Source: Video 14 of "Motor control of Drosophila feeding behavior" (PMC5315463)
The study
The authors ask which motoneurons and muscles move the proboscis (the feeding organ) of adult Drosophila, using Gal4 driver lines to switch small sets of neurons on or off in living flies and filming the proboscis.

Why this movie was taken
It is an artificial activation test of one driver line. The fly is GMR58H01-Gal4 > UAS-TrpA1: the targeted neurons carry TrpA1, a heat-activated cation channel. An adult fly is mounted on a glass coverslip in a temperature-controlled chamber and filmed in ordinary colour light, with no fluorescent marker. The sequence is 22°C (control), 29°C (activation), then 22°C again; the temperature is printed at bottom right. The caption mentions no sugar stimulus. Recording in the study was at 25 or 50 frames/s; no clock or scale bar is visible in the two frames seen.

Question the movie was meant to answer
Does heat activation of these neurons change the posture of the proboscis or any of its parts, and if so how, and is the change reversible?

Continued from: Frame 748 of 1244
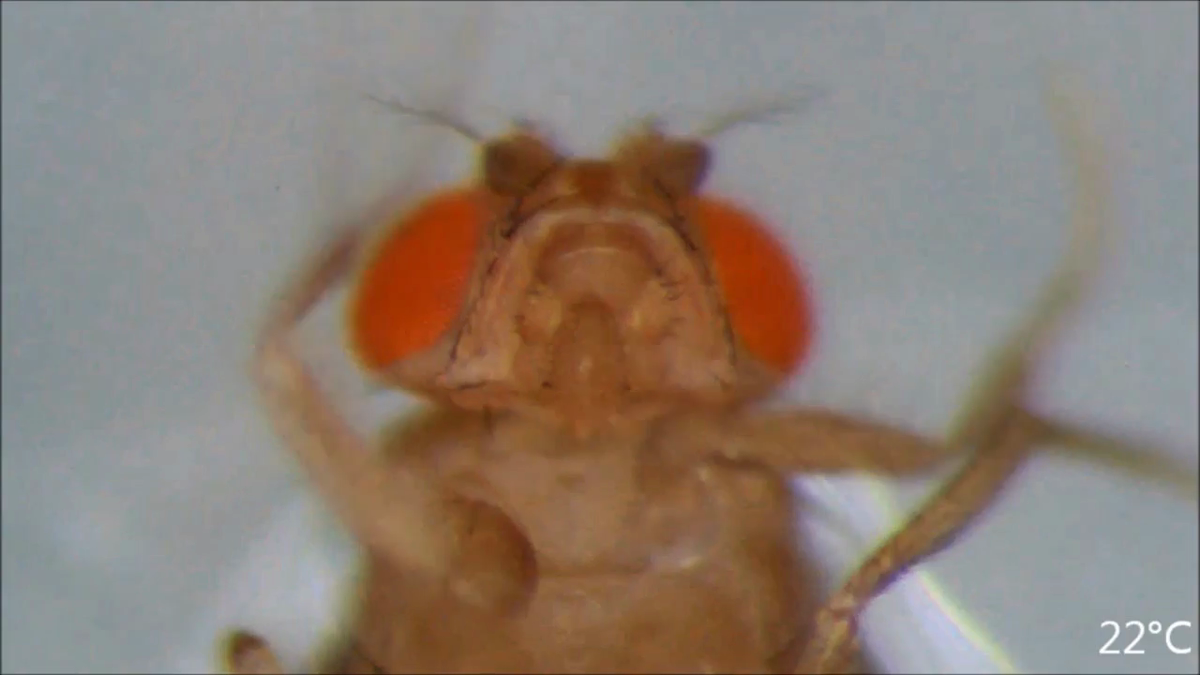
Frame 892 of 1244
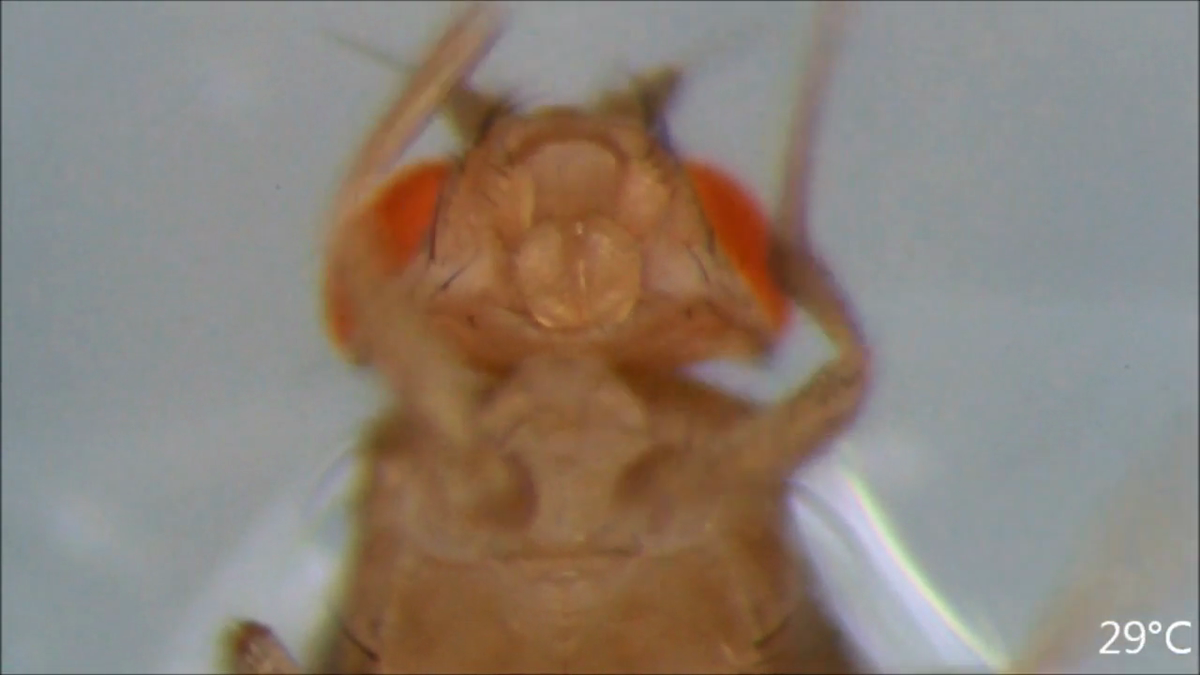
The GMR58H01 neurons' effect on the labella is now seen from the front. Through the 22°C control, the folded mouthparts stay a narrow midline lobe while the forelegs flail. From the first 29°C frames, where TrpA1 should be depolarising the GMR58H01 neurons, the tip is a broad, rounded disc about 1.6 times as wide, with two roughly symmetrical halves meeting at a midline groove. Paired muscles have probably spread the labella, without obvious rostrum swing or haustellum unfolding. This offers an explanation for the side view, where the labellar lobe stopped standing out at 29°C: lobes swung apart would lie flatter against the face. In other work, driving the motoneuron of labellar muscle 7 opens the two lobes from the retracted proboscis (PMC7316511); whether that neuron is among those active here cannot be seen.

The head is also tipped back, exposing more of its underside and the neck region. Pitch alone should not widen the lobe this much, but it could bring a wider, hidden surface into view, so some of the change may be viewpoint. The temperature label and posture change together, probably at a cut, so onset speed is unknown. The short warm stretch so far cannot show whether the spreading is sustained, or whether the neurons drive the neck too, since pitch varied independently of temperature before.

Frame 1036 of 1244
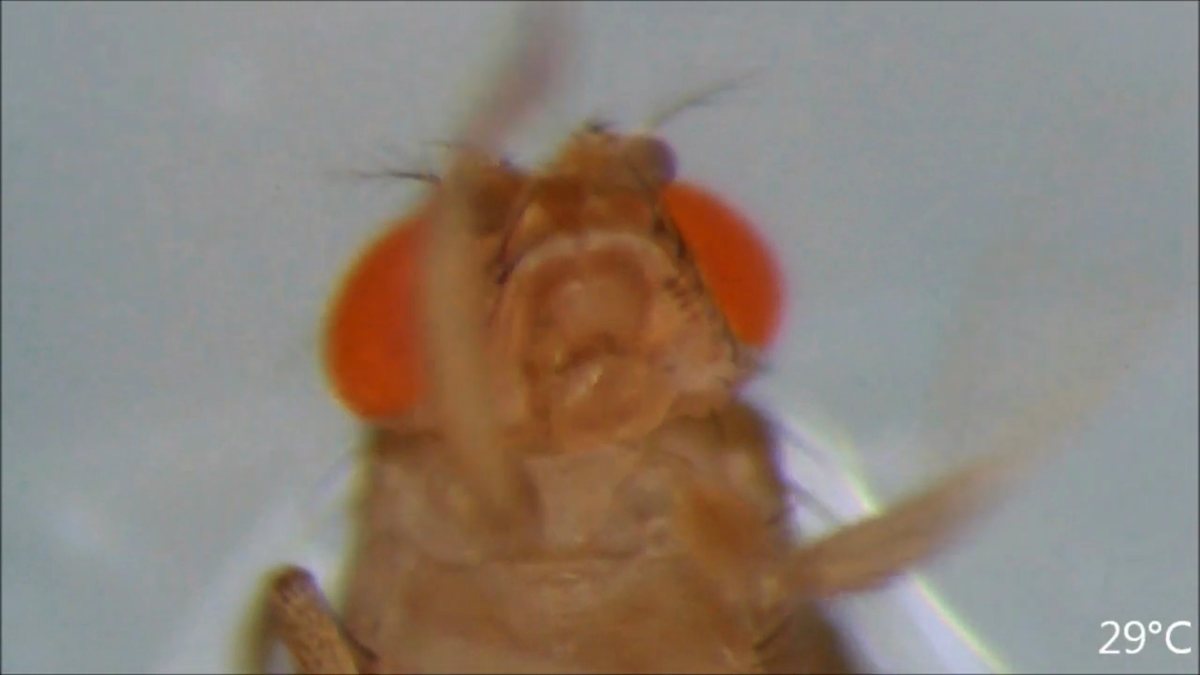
The labellar motor system holds the labella open through this stretch of 29°C. The broad, two-halved disc persists whenever the head faces forward, and it stays about as wide after the head tips back down to a more frontal pitch. This weakens my earlier concern that tilt had merely exposed a wider surface. Sustained opening fits TrpA1 tonically depolarising the GMR58H01 neurons, which probably drive the labellar-spreading muscles on both sides, directly or through other neurons.

The rostrum and haustellum still show no clear extension, so spreading appears separable from the rest of the feeding sequence. Twice, including at the end, the head turns and the disc is seen obliquely; its apparent narrowing and asymmetry there cannot be read as closure. Forelegs pass across or close beside the mouth several times, but the labella were already open and look the same afterwards, so touch neither starts nor ends the spreading.

The neck turns and pitches the head at constant temperature, and the legs keep struggling, so the neurons do not lock either in place. Cooling must now show whether this open posture reverses as the side-view change did.

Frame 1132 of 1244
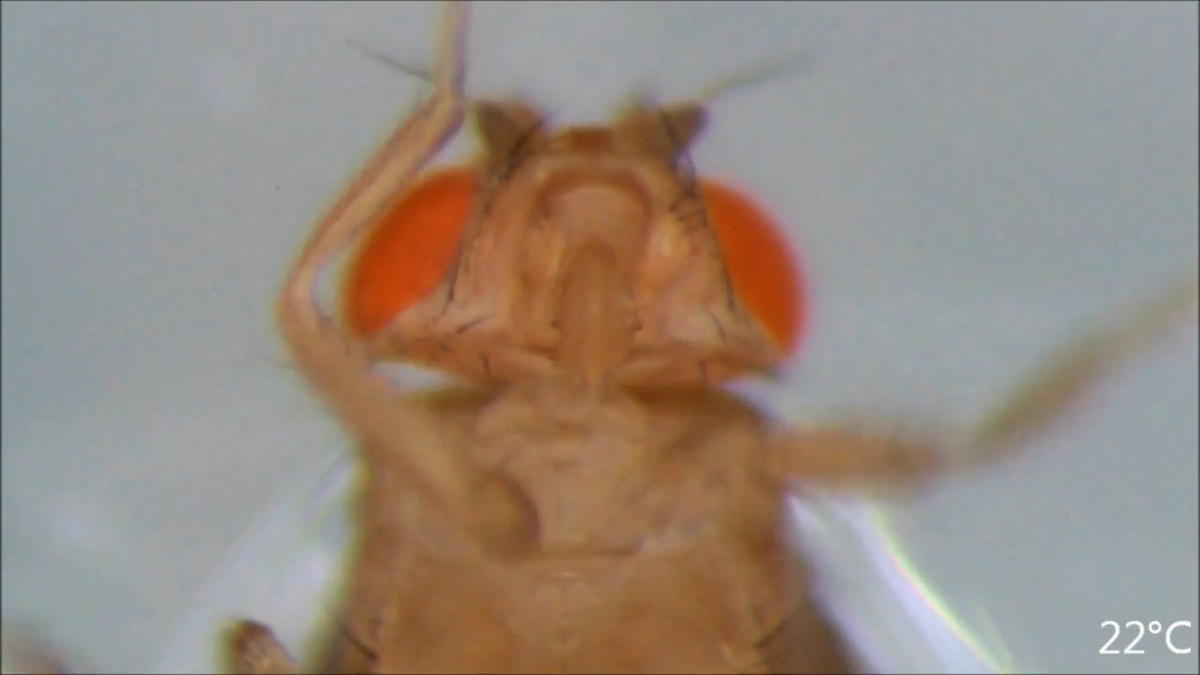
The labellar motor system has now returned to its folded state, so the open posture seen from the front is reversible too. Through the last 29°C frames the labella stay spread as a broad, two-halved disc, and at 22°C a narrow midline lobe like that of the earlier control replaces it. Frames with similar head pitch and the mouth clear exist on both sides of the switch, so viewpoint cannot explain this narrowing. My remaining doubt about tilt in the first warm frames can be dropped.

Cooling should close TrpA1 and end the tonic drive from the GMR58H01 neurons, letting the spreading muscles relax. Elastic recoil of the cuticle or antagonist muscles could then fold the labella. The change probably spans a cut, so closing speed is unknown. The lobe then reaches slightly higher up the face, perhaps from further folding or slight head pitch.

The forelegs keep flailing with the labella open or closed. This movie has no warmed fly lacking TrpA1. In another movie of the study, however, a fly with TrpA1 in a different set of proboscis neurons pushes its labella forward at 29°C, with no such loss of the labellar lobe in side view, so warming by itself is a less likely cause.

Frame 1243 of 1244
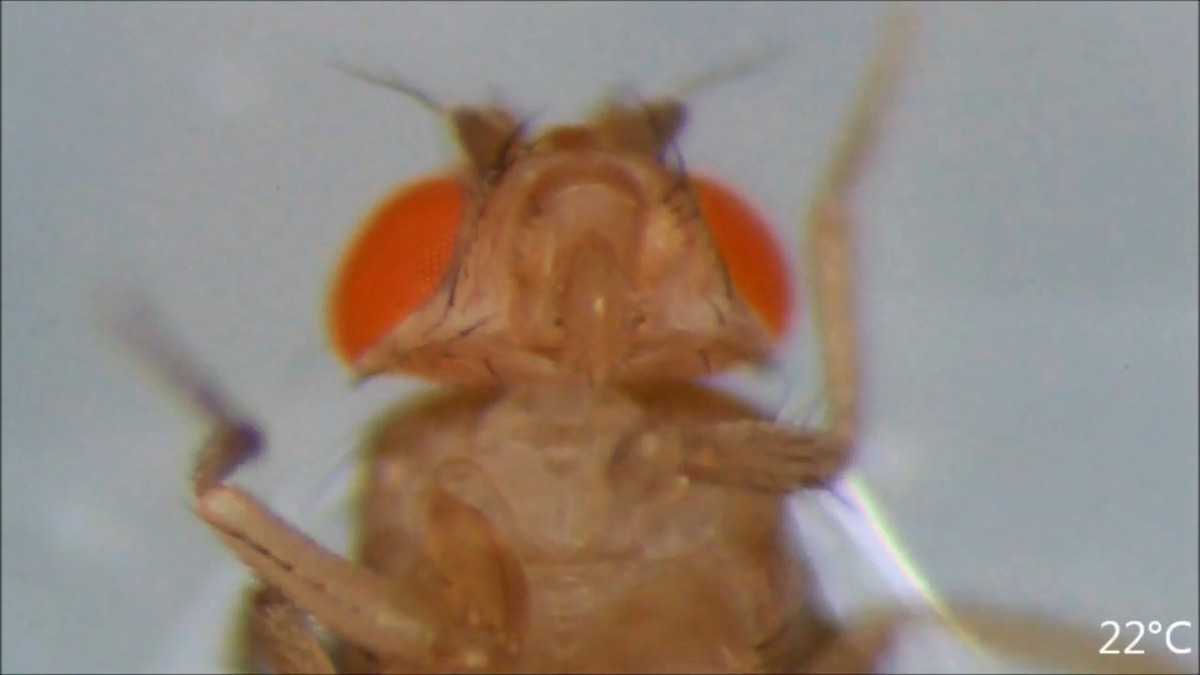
The labellar motor system stays at rest through the remaining 22°C recovery. The labella remain a narrow, roughly symmetrical midline lobe in every sample where the mouth is clear, with no re-spreading, rostrum swing or haustellum unfolding. This strengthens reversibility: with TrpA1 presumably closed, the GMR58H01 neurons leave no visible lasting drive, and antagonist muscles or cuticle elasticity are enough to keep the labella folded.

Late on, a foreleg bends across the lower face and briefly covers the mouth, then swings out beside the thorax, and the lobe looks the same afterwards. Any touch therefore evokes no lasting opening. The forelegs otherwise keep flexing and extending, still consistent with struggling, while the neck holds the head almost steady until a small final shift.

Overall, the movie supports reversible labellar spreading without proboscis extension. It cannot show whether the responsible neurons are motoneurons or act upstream of them, or exclude an effect of heat alone.

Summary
The fly's proboscis has jointed segments, the rostrum and haustellum, and ends in paired labella. Motoneurons in the subesophageal zone move these parts through paired muscles. Here TrpA1 should depolarise the GMR58H01 neurons at 29°C, bypassing taste. Times are frame numbers, because the playback rate is uncertain.

In side view, the rostrum and haustellum stay folded at 22°C (frames 94-295), at 29°C (298-526) and after cooling (from 529, through 745). The labellar tip does change: at 22°C it is a pale, rounded lobe with a notch behind it, at 29°C this no longer stands out and the mouthparts reach about a tenth of an eye length less far, and after cooling the lobe is back. A suspected extension at 730 was almost certainly a foreleg.

A cut by 748 gives a front view, possibly of another fly. The labella form a narrow midline lobe at 22°C. From 874, at 29°C, they are spread into a broad, two-halved disc about 1.6 times as wide, and they stay open whenever the mouth is clear and faces forward, through 1096. From 1099, at 22°C, they are folded again, and they remain so to 1243. The forelegs flail and the neck moves the head at both temperatures.

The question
Largely answered for posture. Warming is accompanied by a clear change: both labella spread roughly symmetrically while the rostrum and haustellum show no clear extension. The spreading lasts through the warm phase and reverses at 22°C. Frames 748, 892, 1048, 1102 and 1243 show this from the front; in side view, loss of the labellar lobe (compare 238, 388 and 586) agrees with it, although alone it could also mean an inward pull.

The cause is less certain. The movie has no warmed fly lacking TrpA1 or Gal4, and probably has cuts at the temperature changes, so onset and closing speeds are unknown. Heat alone is a less likely cause, because in another movie of the study a fly with TrpA1 in GMR81B12 neurons pushes its labella forward at 29°C and keeps its labellar lobe. The movie cannot separate motoneurons from upstream neurons, or identify the muscle; muscle 7, whose motoneuron opens the labella in other work (PMC7316511), is a candidate.

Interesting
1. The labella open while the proboscis is retracted. In normal feeding, flies spread the lobes when the extended labella touch food (PMC9882754), so the motor drive for spreading may be separable from the rest of the sequence. I am fairly confident of the posture, less of the circuit. In the study's movie of GMR58H01 with a light-gated channel, the proboscis extends in control light but not when sucrose is offered in activating light, so these neurons might even oppose extension; light, hunger or a different fly could also explain that. Test: activate single labelled motoneurons, with and without sucrose, and image muscle calcium.

2. The labella stay open without visible closing cycles, which suggests tonic drive that neither fatigues nor is overridden by antagonists during this warm phase. Confidence is moderate, because head turns and legs hide the mouth at times and closures of one or two frames could be missed. Test: film continuously through longer and graded heat steps while recording muscle activity.

3. The labella fold again at 22°C and stay folded. Cuticle elasticity, falling haemolymph pressure or antagonist muscles could do this; the movie cannot choose between them. Test: silence candidate antagonist motoneurons and measure closing speed, or cut the spreading muscle's nerve while the labella are open. Closure after the cut would show that opening needs continuing nerve drive; if it persisted with antagonists silenced, it would favour passive recoil.

